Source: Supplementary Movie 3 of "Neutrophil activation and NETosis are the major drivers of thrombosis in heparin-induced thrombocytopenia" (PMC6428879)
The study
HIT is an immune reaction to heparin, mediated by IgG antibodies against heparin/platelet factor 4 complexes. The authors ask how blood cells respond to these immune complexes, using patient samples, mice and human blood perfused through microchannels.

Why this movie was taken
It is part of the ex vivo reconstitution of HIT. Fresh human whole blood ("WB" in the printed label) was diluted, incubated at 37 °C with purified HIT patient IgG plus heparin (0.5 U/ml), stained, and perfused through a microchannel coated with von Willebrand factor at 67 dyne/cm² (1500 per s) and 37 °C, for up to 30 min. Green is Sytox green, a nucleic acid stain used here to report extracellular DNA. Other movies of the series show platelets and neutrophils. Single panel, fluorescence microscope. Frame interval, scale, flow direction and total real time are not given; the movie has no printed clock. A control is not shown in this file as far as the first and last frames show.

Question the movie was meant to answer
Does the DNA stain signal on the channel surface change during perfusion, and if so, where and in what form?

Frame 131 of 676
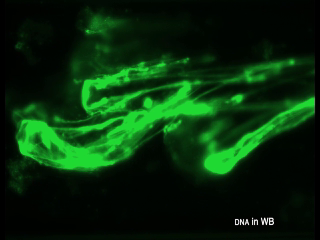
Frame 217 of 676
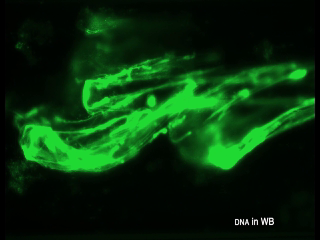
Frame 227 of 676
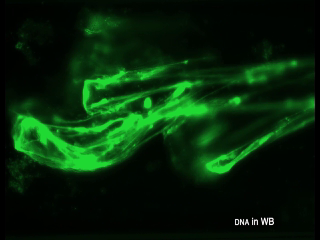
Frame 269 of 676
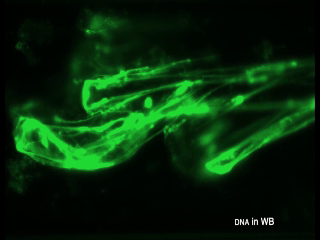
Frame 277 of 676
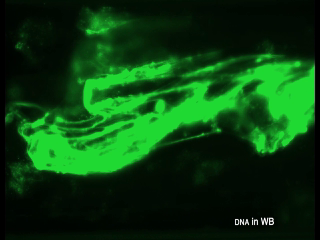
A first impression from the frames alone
A weak surface patch present beforehand marks where the massive DNA hairpin is later held. The patch is visible in the opening frames, while that part of the surface carries no cable. In 131-269 a hairpin with a rounded upstream head and trailing limbs sits at or just downstream of this place. Once the head is gone (277), the faint patch shows again. The DNA therefore looks draped over a pre-existing, weakly stained deposit. If so, nets are held by loops hung on adherent posts more than by sticking along their length. The identity of the patch (platelet aggregate, cell remnant) is a guess.

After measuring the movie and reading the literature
DNA bundle rests briefly beside a fixed patch
In one event in one channel, a DNA bundle came to rest against a faint patch already stuck to the floor and then slid away while the patch stayed put, which does not show that the patch held it, since such a contact could easily be chance.

The central claim, that DNA is held by a loop hung on a pre-existing post, is not supported. It rests on one event in one field. The tests it needs are a z-stack, many events scored against random positions, and exact overlay of channels. The first two cannot be run here. The third came out imperfect, and a random-placement test was not significant: the head overlaps an earlier deposit as much as observed in 11.9% of placements.

What is seen is simpler. A faint patch lies on the channel floor from the start, keeps its position and is visible again later. A bright hairpin head then lies at its downstream edge, sharing 73 of the patch's 394 pixels, while a fainter veil overlies the patch. Between frames 215 and 225 the head slides 26 pixels downstream and the patch does not move; by eye a node on the upstream net moves with the head. Its apparent return at 227 is probably an edit, because the net in 227-269 resembles the earlier frames more.

What the patch is remains likely rather than proven. Movie 1, the platelet channel of the same field, has a similar hook. Yet the overlay misses by 8 to 14 pixels before the hairpin and by about 23, at the search limit, afterwards; correlation without a shift is poor. The differently cropped movies may explain this. Neutrophils appear abruptly together with the mass. In two of three registrations made without hairpin information they lie in the head more than in the patch; in the third the two are equal.

I think a neutrophil-DNA mass carried by its upstream tether came to rest near the deposit. The tether is inferred. Weak adhesion at the patch remains possible, since the head held its place for many frames and a very thin strand seems to trail from the patch beforehand.

The paper shows platelets, neutrophils and DNA together and measures coverage. It does not, in what I read, treat anchoring sites. Its neutrophils form DNA webs on P-selectin without platelets, so platelet posts are not a general need. Shear-dependent DNA binding to von Willebrand factor is the nearest known mechanism. What remains new is one description. The end of Movie 3 also matches the start of Movie 4, whose figure is labelled KKO, so the antibody is uncertain.

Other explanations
1. Loop hung on the patch as a post (the finding), about 10%. For: patch exists first, head rests there, veil overlies it. Against: 1 event; the bright apex begins at the patch's downstream edge, not around it; head leaves with patch unmoved; chance overlap 11.9%. Also, the paper's purified neutrophils without platelets form DNA webs on P-selectin (Fig. 4c), so platelet posts are not needed at least on that coating.
2. Weak sticky contact or flow obstacle, about 15%. For: stable rest, thin strand already on the patch. Against: same chance figures; 43% of random open points lie within 10 px of one of 35 platelet-channel deposits (that map uses a registration fitted with the patch included).
3. Other, about 10%, including a wrong match between channels or misread clip order. Pure projection without contact is counted within the best explanation. The patch and head are not artefacts of stage shift.

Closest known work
Nearest opened: PMC6428879 (source). Same: DNA, neutrophils and platelets deposit together under this flow. Different: no positions of attachment. PMC7367192 (opened, passages): DNA binds von Willebrand factor under shear, proposed to immobilise NETs; molecular, no posts. PMC9441824 (opened, passages): same assay in vaccine-induced thrombosis; no anchor sites in the passages read. PMC12867151 (search abstract only): neutrophils need platelets to adhere to immune complexes under flow. PMC4221155 (search abstract only): NETs anchored to neutrophils. Left as new: only a single description of a DNA-rich mass pausing beside an earlier deposit and moving on. Five searches found no DNA loops hung on platelet deposits.

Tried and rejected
Exact replay of clips: none found; clip order instead judged from net structure. First registration gave no output. Registration with more marks did not improve co-location and made the offset larger, so the platelet identity is lowered to likely. The earlier head-versus-patch neutrophil contrast used fits that included the hairpin, partly circular; the replacement gives 2 of 3 in favour. Platelet-patch growth is threshold and focus dependent: area 263, 309, 368, 212, 281, with the last interval lost after a field shift; no growth claim. The strand could not be measured after the hairpin because the net edge enters the profile.

